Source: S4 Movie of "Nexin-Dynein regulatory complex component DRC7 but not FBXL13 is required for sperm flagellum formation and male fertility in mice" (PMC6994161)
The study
The N-DRC links neighbouring doublet microtubules in the axoneme, the microtubule core of motile cilia and flagella. The authors made knockout mice lacking Fbxl13 (DRC6) or Drc7 and examined male fertility, sperm and ciliated tissues.

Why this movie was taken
It is part of the examination of ciliated tissues other than testis. It shows ependymal cilia in a brain preparation from a Drc7-/- mouse (exons 9–11 deleted); S3 Movie is the wild-type counterpart. Single panel, greyscale differential interference contrast, 60x objective; no fluorescent marker is described for this imaging. The methods give recording at 200 frames per second with a high-speed camera; the file has 100 frames, but no clock is printed and it is not stated whether every recorded frame was kept or at what speed it plays. Scale bar 10 µm.

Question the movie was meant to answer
What is the motility of ependymal cilia in a mouse without Drc7, for comparison with wild type?

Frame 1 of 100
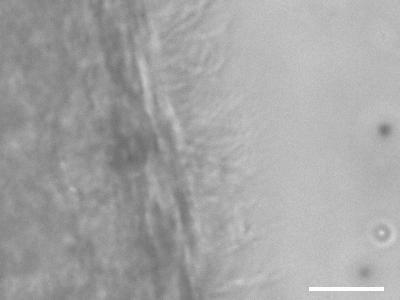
Ependymal cells line the brain's ventricles, and each carries a tuft of motile cilia that normally beat together to push cerebrospinal fluid along the wall. Inside each cilium, dynein arms make neighbouring doublet microtubules slide, and structures including the N-DRC, which links the doublets, restrain that sliding so that it becomes bending. Work in other organisms, notably algae and trypanosomes, implicates DRC7 in this complex; the question here is whether mouse ependymal cilia can still beat without it, and with what waveform and rhythm.

In this Drc7-/- preparation the tissue lies on one side, its ependymal surface seen edge-on, and a dense fringe of cilia reaches roughly 8–10 µm into the fluid. The knockout cells have therefore built and docked many cilia of substantial length, so DRC7 is not needed for ciliogenesis here, although axoneme ultrastructure cannot be judged by DIC. Neighbouring cilia lean at different angles along the surface, some sweeping obliquely and others standing nearly straight out, which would fit cilia caught at different beat phases but equally fits immotile, splayed ones. A single frame cannot separate these. Small particles in the fluid beyond the tips may later report flow, though some are out of focus and their distance from the cilia could limit that.

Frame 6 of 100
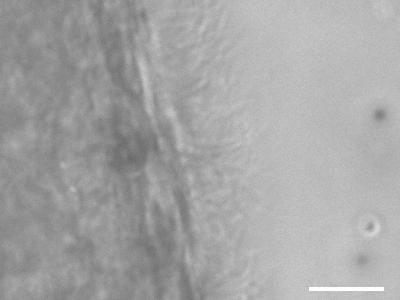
The Drc7-/- ependymal cilia are beating, and the fluid is moving with them. The cilia change lean and curvature from frame to frame while the tissue edge beneath stays fixed, so the immotile, splayed alternative can be dropped for much of this fringe. Toward one end, a bundle stretched obliquely into the fluid during the first frames is replaced by shorter, more curved profiles, as expected when cilia pass into another part of the stroke. Dynein-driven sliding is therefore still converted into bending without DRC7, perhaps because the remaining N-DRC is sufficient.

All three particles travel about 2 µm, first partly toward the cilia, then turning together and speeding up along the wall. Diffusion would scatter them independently, so this shared, uneven path probably reflects pulses of beat-driven flow, though bulk drift could contribute. The overlapping cilia do not yet reveal a full cycle, so frequency, waveform and equivalence to wild type remain unsettled.

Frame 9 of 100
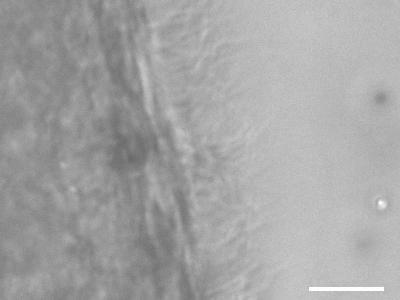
The Drc7-/- cilia keep bending and the fluid now travels more clearly along the wall. At the upstream end of the fringe, the short, curved profiles give way to longer ones reaching obliquely into the fluid and leaning in the direction of particle travel. Midway along, cilia that stood nearly straight out also show more of this lean. Such a shift is what an extended, effective-stroke posture would look like, but overlap prevents following one cilium, so I cannot call it a completed cycle.

All three particles share this direction, now drifting slightly away from the wall rather than toward it. Two move steadily, about 2 µm in total, while the third covers about 3.5 µm and slows slightly as it passes through focus. It probably occupies a different depth and so a different layer of the flow. This fits flow driven by the cilia, although bulk drift remains possible. Whether the knockout cilia move fluid as well as wild type is still open.

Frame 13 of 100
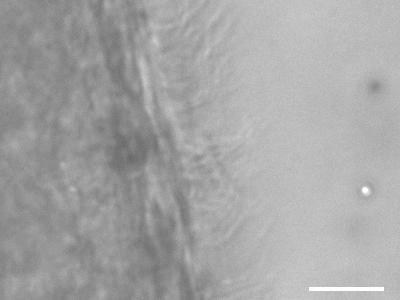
The Drc7-/- cilia are changing posture repeatedly, and different stretches of the fringe are out of step. At the downstream end, cilia bow into curved profiles around frame 11, then by frames 12–13 stretch out as long, oblique ones leaning with the flow. At the upstream end, the oblique bundle seen at frame 9 has largely given way, for the second time. Dynein sliding is therefore probably still being switched in alternation, which is what makes an axoneme oscillate rather than bend once. The phase offset could be metachronal coordination, but overlap hides single cilia and full cycles.

The particles, which had drifted slightly away from the wall, now turn back toward it while still travelling along it. The best-focused one turns most sharply and covers nearly 3 µm; the most blurred dark one farther downstream covers less than 2 µm. A steady bulk drift would not reverse like this, so pulsed, cilia-driven flow is more likely. Its strength relative to wild type remains unmeasured.

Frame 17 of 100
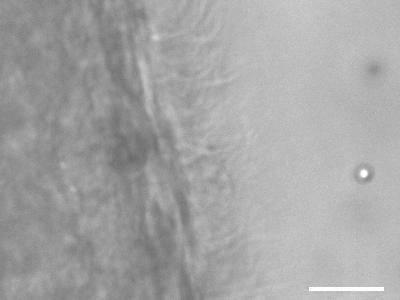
The Drc7-/- cilia at the downstream end are probably entering a recovery stroke. Those that reached obliquely with the flow at frame 13 become bowed by frames 15–17: their lower parts stand out from the wall while their tips still point downstream. A bend starting near the base, with the tip trailing, would give this shape and would require dynein activity to switch across the axoneme. Bowed profiles appeared here around frame 11 too, so the postures recur, although overlap prevents timing a cycle in one cilium. Just below this stretch, other cilia now stand nearly straight out, so neighbours remain out of step.

The fluid keeps moving along the wall. The sharpest particle first moves toward the cilia, then roughly doubles its along-wall speed and drifts slightly outward; its changing focus suggests movement in depth as well. The dark particle farther downstream speeds up later, with little sideways motion. Both cover about 2.3 µm, but these local differences favour cilia-driven pulses over uniform drift. If every 200-per-second frame was kept, that is roughly 115 µm/s.

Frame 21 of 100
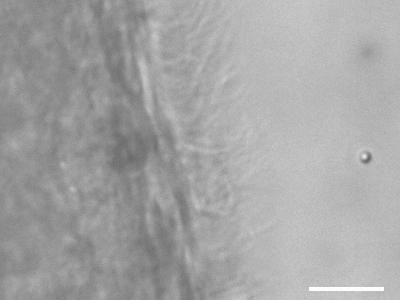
The Drc7-/- cilia at the downstream end swing from their bowed posture back into an extended one. They are still bowed at frames 17–18, then by frames 20–21 reach out as long, oblique profiles leaning with the flow. This supports the recovery-stroke reading: a bend formed near the base has probably travelled out and straightened as dynein activity switched again. Upright or hooked profiles are meanwhile most obvious midway along the fringe by frame 19, and farther upstream by frames 20–21. That hints at a phase wave moving against the flow (antiplectic), but overlapping cilia make this a guess.

The sharpest particle starts slowly again, about 0.4 µm per frame, then doubles its speed while turning slightly away from the wall and changing focus. The blurred dark particle downstream moves steadily and drifts toward the wall. Such divergence favours local, beat-driven flow over uniform drift, though depth differences contribute. Beat frequency and equivalence to wild type remain unsettled.

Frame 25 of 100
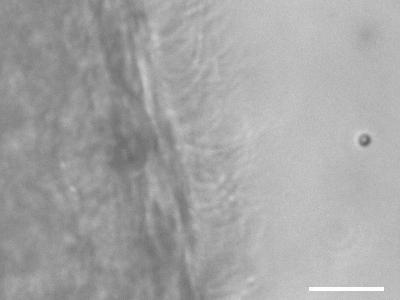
The Drc7-/- cilia at the downstream end pass from the extended posture back into a bowed one, so dynein activity keeps switching rhythmically without DRC7. Long oblique profiles at frame 21 give way by frames 22–23 to more upright ones, and by frame 25 many are curved, their outer parts bent downstream. Bowed profiles also appeared here around frames 11 and 17, suggesting a cycle of roughly 6–8 frames. If all 200-per-second frames were kept, that is about 25–33 Hz, only a rough estimate from overlapping cilia.

The sharpest particle moves about 0.75 µm per frame until frame 23, then half that. With its earlier slow and fast phases, this fits flow pulsing at a similar rhythm. The blurred particle also covers about 2.2 µm.

An upstream cilium or bundle reaches far into the fluid at frame 23, before mid-fringe profiles extend at frames 24–25. This order does not strengthen the antiplectic guess, so wave direction remains open.

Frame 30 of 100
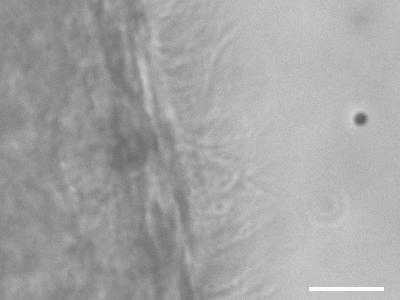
The Drc7-/- cilia complete another shift from bowed to extended posture, and the fluid surges as they do. Downstream cilia, still bowed at frame 25, straighten to reach obliquely with the flow by frames 29–30, while upstream cilia also extend. Midway, some profiles lean upstream and cross others leaning downstream, so local synchrony is incomplete or cilia at different depths overlap.

The sharpest particle drifts toward the wall at roughly 0.5 µm per frame until frame 28, then turns along it and reaches about 0.7. A newly visible, defocused particle nearer the tips also moves little along the wall until frame 28, then advances more than 1 µm per frame. A shared surge, larger near the cilia, is stronger evidence that the knockout cilia drive this flow, although depth may contribute.

Downstream cilia looked extended at frames 13 and 21 as well, 8 and 9 frames apart. Together with the bowed postures, this allows about 6–9 frames per cycle, or 22–33 Hz if every recorded frame was kept.

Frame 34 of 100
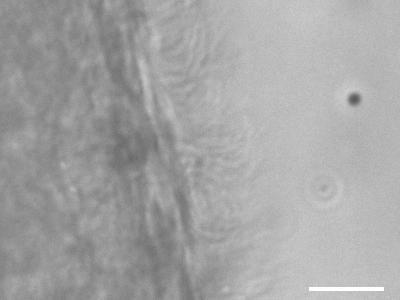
The Drc7-/- cilia move out of the extended posture again, and the flow they drive eases. At the downstream end, the long oblique profiles of frames 30–31 become more compact by frame 32, and by frame 34 many are bowed, with their outer parts pointing downstream. Mid-fringe cilia now stand nearly straight out with hooked tips. This fits entry into recovery as dynein activity switches, nine frames after the bowed profiles of frame 25 and within the broad 6–9-frame estimate.

The defocused particle nearer the tips advances about 1.1 µm along the wall at first, then only 0.3–0.4 µm per frame, and turns from drifting toward the wall to drifting away. The sharp particle peaks later, near 0.8 µm, and slows to about 0.5. Momentum should cross this distance in far less than a frame interval, so the offset probably reflects nearby cilia in different phases. The near-tip particle is now the slower one, so the earlier "larger near the cilia" surge was transient, not a steady gradient.

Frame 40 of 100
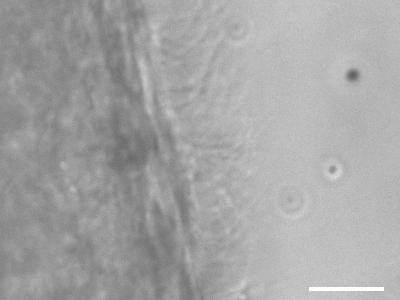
The Drc7-/- cilia carry the beat through another half-cycle while the flow drops toward a trough. Downstream cilia, bowed at frame 34, straighten until by frames 39–40 long profiles lean obliquely with the flow. At the upstream end the order is reversed: extended cilia at frames 35–36 give way to compact profiles by frames 38–40. Extended postures have recurred downstream near frames 13, 21, 30 and 40, that is every 8–10 frames, or 20–25 Hz if every recorded frame was kept. Midway along, by contrast, some profiles stay nearly upright and hardly shift from frame 35 to 40, so that stretch probably beats more slowly or with a smaller sweep, unless its cilia swing mostly in depth.

The sharp particle slows from about 0.7 to 0.4 µm per frame. The defocused one first moves outward, then turns back toward the wall. Two newly visible particles closer to the tips barely advance over frames 38–39. Slowing across these positions supports pulsed rather than steady drive. It also weakens a simple link between extended posture and surge: downstream cilia may be finishing their effective stroke while upstream ones recover, leaving little net push.

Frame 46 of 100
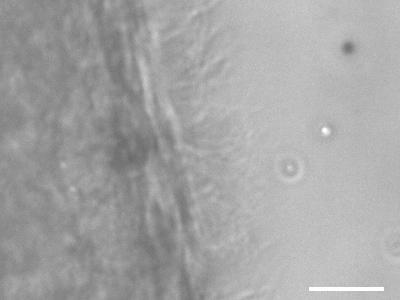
The Drc7-/- cilia drive the clearest fluid pulse so far, then the flow falls back. From the trough at frame 40, the particle that was defocused near the tips, now sharpening about 20 µm from the wall, accelerates to about 1.4 µm per frame by frame 42 and slows to about 0.4–0.5 by frame 46. A ringed particle nearer the wall swings from almost no movement to about 1.1 and back to 0.2 µm, while the distant dark one, about 25 µm out, varies only between 0.35 and 0.75. The particle closest to the downstream tips moves fastest, nearly 2 µm per frame, before leaving the field. The farthest particle thus feels the pulse least, which points to the cilia as its source, although the two nearer ones swing about equally and depths differ.

Downstream cilia pass from oblique to bowed around frames 42–43, then lean obliquely with the flow again by frame 46, while upstream cilia stretch out around frames 43–44. The surge therefore overlaps upstream extension and downstream recovery, so different stretches probably take turns driving flow. Oblique postures return here after only about 6 frames but took 8–10 before, so 6–10 frames per cycle is the safer range (20–33 Hz if every frame was kept).

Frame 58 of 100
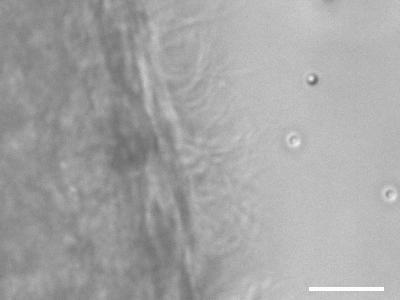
Between two lulls, the Drc7-/- cilia drive another flow pulse, now clearest close to their tips. The defocused particle nearest the fringe almost stalls over frames 46–49, surges to about 1 µm per frame over frames 51–53, then nearly stalls again over frames 54–58, staying mostly below 0.2. The sharp particle farther out peaks in the same interval, but between lulls of about 0.45 µm per frame, and the distant dark one stays near 0.65. The lulls are about 8–9 frames apart and the surge follows the one at frame 42 by about 10, so this beat sits toward the slow end of the 6–10-frame range (20–25 Hz if every recorded frame was kept).

Averaged over the interval, the near-tip particle moves at only about half the sharp one's speed. Recovery strokes probably cancel part of each forward push there, while flow from many cilia blends farther out; depth may also contribute. So the pulsing, rather than the mean speed, fades with distance here.

Downstream cilia pass from oblique at frames 46–48 to bowed by frame 54, and many are strongly bowed at frame 58, tips pointing downstream. Upstream, long profiles at frame 48 become compact and curved. Bending persists without DRC7; equivalence to wild type remains untested.

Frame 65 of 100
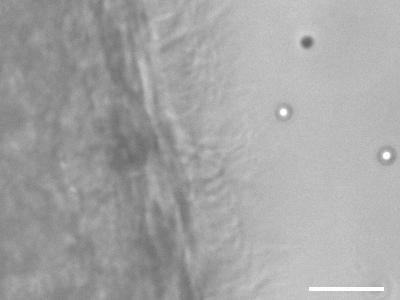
The Drc7-/- cilia drive another flow pulse, and the recovery posture appears at different times along the fringe. Downstream cilia are most strongly bowed at frames 58–59, tips trailing with the flow, then unroll into straighter, oblique profiles. A similar hooked loop forms roughly 20 µm upstream at frames 60–61. This order again hints at an antiplectic wave, but earlier intervals did not show it consistently, so it remains a guess.

The particle nearest the tips leaves its long stall and accelerates to about 0.8–0.9 µm per frame by frames 61–62, then eases to 0.4 by frame 65. The peak comes about 10 frames after the one at frame 52, as that one did after frame 42: about 20 Hz if every frame was kept. The outermost particle also peaks then, near 1.1 µm, but rises from about 0.55–0.7 rather than from near zero, so its relative pulsing is weaker, as in the last interval. The one farthest downstream is fastest over frames 63–65, perhaps because nearby cilia push later. All three change focus together, suggesting shared motion in depth or slight focal drift.

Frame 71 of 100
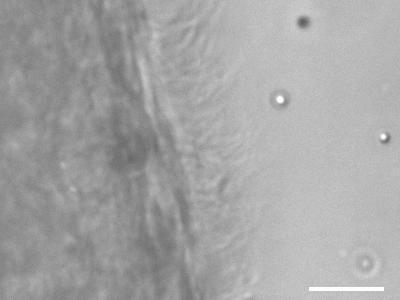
The Drc7-/- cilia let the flow fall to a deep lull, then restart it. The near-tip particle slows from about 0.45 to 0–0.2 µm per frame over frames 68–70, edging slightly outward, then jumps about 0.85 µm by frame 71. The outermost particle follows the same course but never quite stops, while the dark one downstream slows too but recovers a frame earlier. Such a shared stop and restart argues strongly against steady bulk drift.

During the lull, upstream cilia that were extended at frames 65–66 are compact, presumably recovering. Midway toward the downstream end, a hooked profile at frames 66–67 opens by frames 68–69, its bend apparently moving outward. This is the best view so far of probable base-to-tip bend propagation, although overlapping cilia could mimic it. Hooked profiles then appear farther downstream by frame 70, opposite to the antiplectic hint.

The near-tip lull is centred near frame 69, about 12 frames after the previous one near frame 57. That is longer than the 10-frame spacing of the pulse peaks, probably because broad lulls are hard to time or single beats vary.

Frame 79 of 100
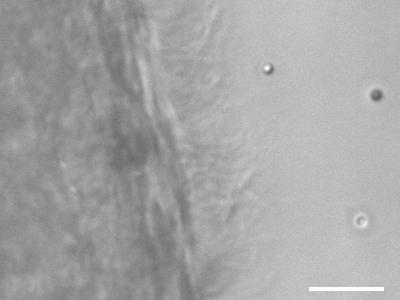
The Drc7-/- cilia drive a strong flow pulse at once, then let it fade as another recovery phase passes along the fringe. The near-tip particle covers about 1.4 µm in the first frame and then slows to 0.2–0.4 µm per frame over frames 75–78. The outermost particle falls less, from about 1.1 to 0.5. A defocused upstream particle also surges and slows, but is carried outward while the near-tip one moves toward the wall; both then reverse sideways. Opposing lateral motion points to local beat-driven currents rather than drift of the whole preparation.

Downstream cilia are strongly bowed by frame 76, then unroll into long oblique profiles by frame 79; midway, hooked, looped profiles at frames 72–74 also give way to oblique ones. Flow begins to recover as these stretches extend, consistent with a new effective stroke. The pulse peaks at frame 72 in all three tracked particles, or within a frame of it, 10 frames after the peak near frame 62. The lulls are more irregular, here about 8 frames apart after a 12-frame gap, probably reflecting imprecise timing or beat-to-beat variation rather than a lasting change of pace.

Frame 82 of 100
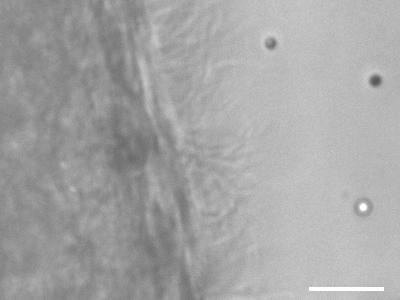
The Drc7-/- cilia drive another strong flow pulse, this time while much of the visible fringe folds into recovery. The near-tip particle accelerates from about 0.8 to 1.1 and then 1.4–1.5 µm per frame, matching its surge at frames 71–72. The upstream particle doubles from about 0.35 to 0.7–0.8 µm, whereas the outermost one stays near 0.65, so the push is local and uneven. All three also change focus, suggesting shared movement in depth or slight focal drift.

Long oblique profiles midway along the fringe become hooked by frame 80 and looped by frames 81–82; downstream cilia bow at about the same time. This weakens my previous link between extension and a new effective stroke: those cilia may have been finishing one, while upstream or out-of-focus neighbours probably supply the later push. Near-tip surges have now come near frames 52, 62, 72 and 82. That regular 10-frame spacing is the clearest rhythm in the movie, about 20 Hz if all frames were kept, though it times the combined push of many cilia rather than one cilium's beat.

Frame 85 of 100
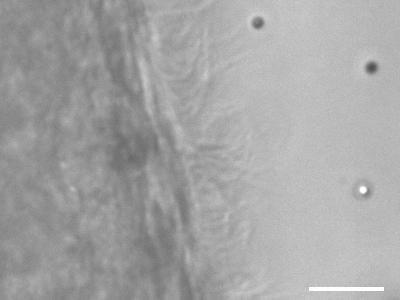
The Drc7-/- cilia at the downstream end fold more deeply into recovery, and the pulse beside them fades. By frames 84–85 many are strongly bowed, with their outer parts pointing downstream; similar profiles were clearest here near frame 76, so the posture recurs within the 6–10-frame range. Just upstream of mid-fringe, the outer limb of a looped profile at frames 82–83 shifts farther from the wall by frames 84–85, while compact hooks remain inside it. This is only a weak second candidate for base-to-tip bend propagation: no one cilium is seen to open, and neighbours in different phases would look the same.

The near-tip particle, now beside the bowing cilia, slows from about 1.35 to 1.2 and then 0.8 µm per frame and veers toward the wall. The outermost and upstream particles hold near 0.6 and 0.8 µm, so this slowing is local rather than a preparation-wide change. Bowed cilia probably push less fluid forward, but one pulse cannot prove that link.

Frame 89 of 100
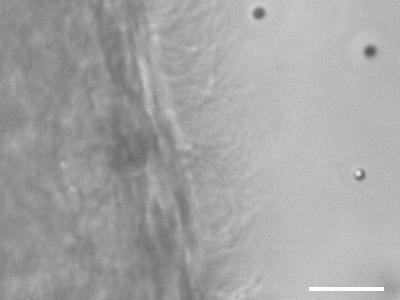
The Drc7-/- cilia pass through another flow lull and begin to push again as they unroll from recovery. Downstream cilia are deeply bowed at frames 85–86, then open through more upright profiles into oblique, fanned ones by frames 88–89. Farther upstream, compact loops persist through about frame 87, and longer profiles leaning with the flow are clear by frame 89. Dynein activity has therefore probably switched again along these axonemes, without DRC7.

Beside the bowed downstream cilia, the near-tip particle slows to 0.15–0.3 µm per frame, then reaches about 0.5 and turns outward by frame 89. The outermost particle falls only to about 0.4 before reaching 0.7; the upstream one dips to a similar minimum and recovers to 0.6 while drifting toward the wall. The deepest lull beside bowed cilia supports weaker forward push during recovery, though depth may contribute. It comes about 10 frames after the previous near-tip lull, at the slow end of the 6–10-frame range. Comparison with wild type is still needed.

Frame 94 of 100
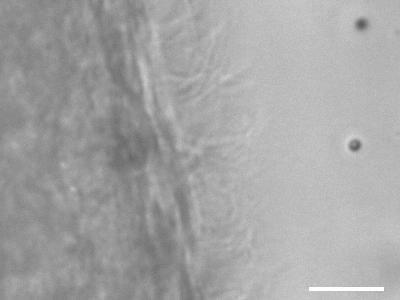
The Drc7-/- cilia drive another modest flow pulse and then fold back into recovery along most of the visible fringe. Downstream cilia, oblique and fanned at frame 89, begin to curve by frames 90–91. By frames 92–94 many are J-shaped, standing out near the base with their outer parts turned downstream. Upstream, long oblique profiles also become compact and hooked. Deep bowing returns about 8 frames after frames 84–86, so dynein activity is probably still switching with the same 6–10-frame rhythm without DRC7.

The near-tip particle is still speeding up, from about 0.75 µm per frame, as it leaves the field. The outermost and upstream particles reach about 0.9–1.0 near frame 92, then ease, both drifting toward the wall. This peak comes 10 frames after the near-tip one at frame 82, so the regular flow rhythm continues. As at frames 80–82, flow peaks while visible cilia bow, which weakens my simple link between bowing and weak push. Neighbours in other phases or at other depths probably supply that drive.

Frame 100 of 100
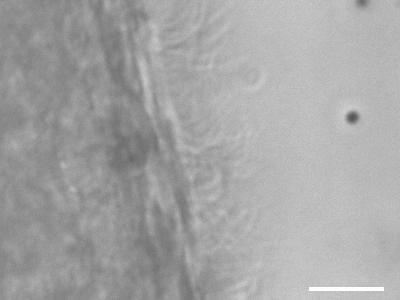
The Drc7-/- cilia are starting another flow pulse as the movie ends, with neighbouring stretches still out of step. Downstream cilia, bowed at frame 94, open into long profiles leaning obliquely with the flow by frames 97–99. Upstream cilia stretch out around frames 95–97, then shorten into hooks and compact loops by frames 98–100, presumably recovering.

The outermost particle accelerates from about 0.5 to 0.8 µm per frame, and the one farther downstream from about 0.4 to 0.55. A faint ring, probably a defocused particle, appears near the tips around frame 97. It creeps at about 0.3–0.5 µm per frame, then jumps about 2 µm downstream and outward in the last frame, suggesting a strong local push.

Across the movie, DRC7 is not essential for mouse ependymal cilia to bend repeatedly or probably to drive fluid. Other work offers a reason: in mouse ependymal cilia DRC7 joins the complex last, and DRC1, DRC2 and DRC4 still assemble without it, whereas cilia lacking any of those three could not drive flow [PMC11910659]. The remaining N-DRC may therefore still regulate dynein-driven sliding. Subtler defects in frequency, waveform or coordination could be missed here; they need the wild-type movie and single-cilium tracking.

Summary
Ependymal cilia beat when dynein arms slide neighbouring doublet microtubules and links, including the N-DRC, help turn sliding into bending. In this Drc7-/- tissue, a dense fringe of cilia 8–10 µm long is present at frame 1 and bending by frame 6. Downstream cilia then alternate between long, oblique postures leaning with the flow (around frames 13, 21, 30, 40, 79 and 97–99) and bowed, recovery-like ones (around frames 17, 25, 34, 58, 76, 85 and 94). A hook opening outward at frames 66–69 suggests base-to-tip bend propagation, although overlapping cilia could mimic it. A mid-fringe stretch changes more slowly, with nearly upright profiles that hardly shift over frames 35–40.

Particles keep travelling along the wall in one direction, averaging 0.5–0.7 µm per frame, but unevenly. A near-tip particle nearly stops at frames 46–49, 54–58 and 68–70 and surges at frames 52, 62, 72 and 82; others surge at 92. The cilia therefore probably drive much of this flow. Postures recur about every 6–10 frames, and the later pulses every 10: 20 Hz if all 200-per-second frames were kept, when the movie would last 0.5 s. Published rates for mouse ependymal cilia at room temperature are similar, 22 ± 5 Hz [PMC9178357].

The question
Partly answered. Ependymal cilia lacking Drc7 are motile: they bend repeatedly throughout the movie, seen clearly at frames 13–25 and 84–99, and fluid moves along the wall in rhythmic pulses (frames 40–46, 67–72). DRC7 is therefore not essential for ciliary bending here, and probably not for directional flow. In the wild-type movie the fringe also moves throughout and particles travel along the wall at broadly similar mean speeds, about 0.6–0.75 µm per frame, so there is no gross loss of motility. This does not establish normal motility: particle distance and depth are not matched, the frame interval is unconfirmed, overlap prevents tracing a full cycle in one cilium, and there is one field per genotype. Modest changes in frequency, amplitude, waveform or coordination cannot be excluded.

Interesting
First, flow pulses regularly every 10 frames in the second half, and the near-tip particle almost stalls between pulses. Many neighbouring cilia may recover together. I am confident of the pulsing, less of its cause: across the movie, flow shows no firm phase link with visible posture at either end of the fringe. Tracking beads at known depths while recording ciliary phase, in both genotypes, would test it.

Second, neighbouring stretches are out of step, and hooked postures seem to pass upstream in some intervals (frames 58–61) but downstream in another (frames 66–70), while mid-fringe cilia change slowly. Coordination may be weak or variable, but this need not involve DRC7, since one stretch of the wild-type fringe changes almost as slowly. Confidence is low. Phase maps from face-on, high-speed imaging of both genotypes would show wave direction and local frequency.

Third, particles veer toward and away from the wall, sometimes oppositely (frames 71–79), and change focus. Local three-dimensional currents could mix fluid near the cilia. Confidence is moderate for sideways motion, low for depth because focal drift is possible. Three-dimensional bead tracking, with cilia arrested as a control, would separate these.

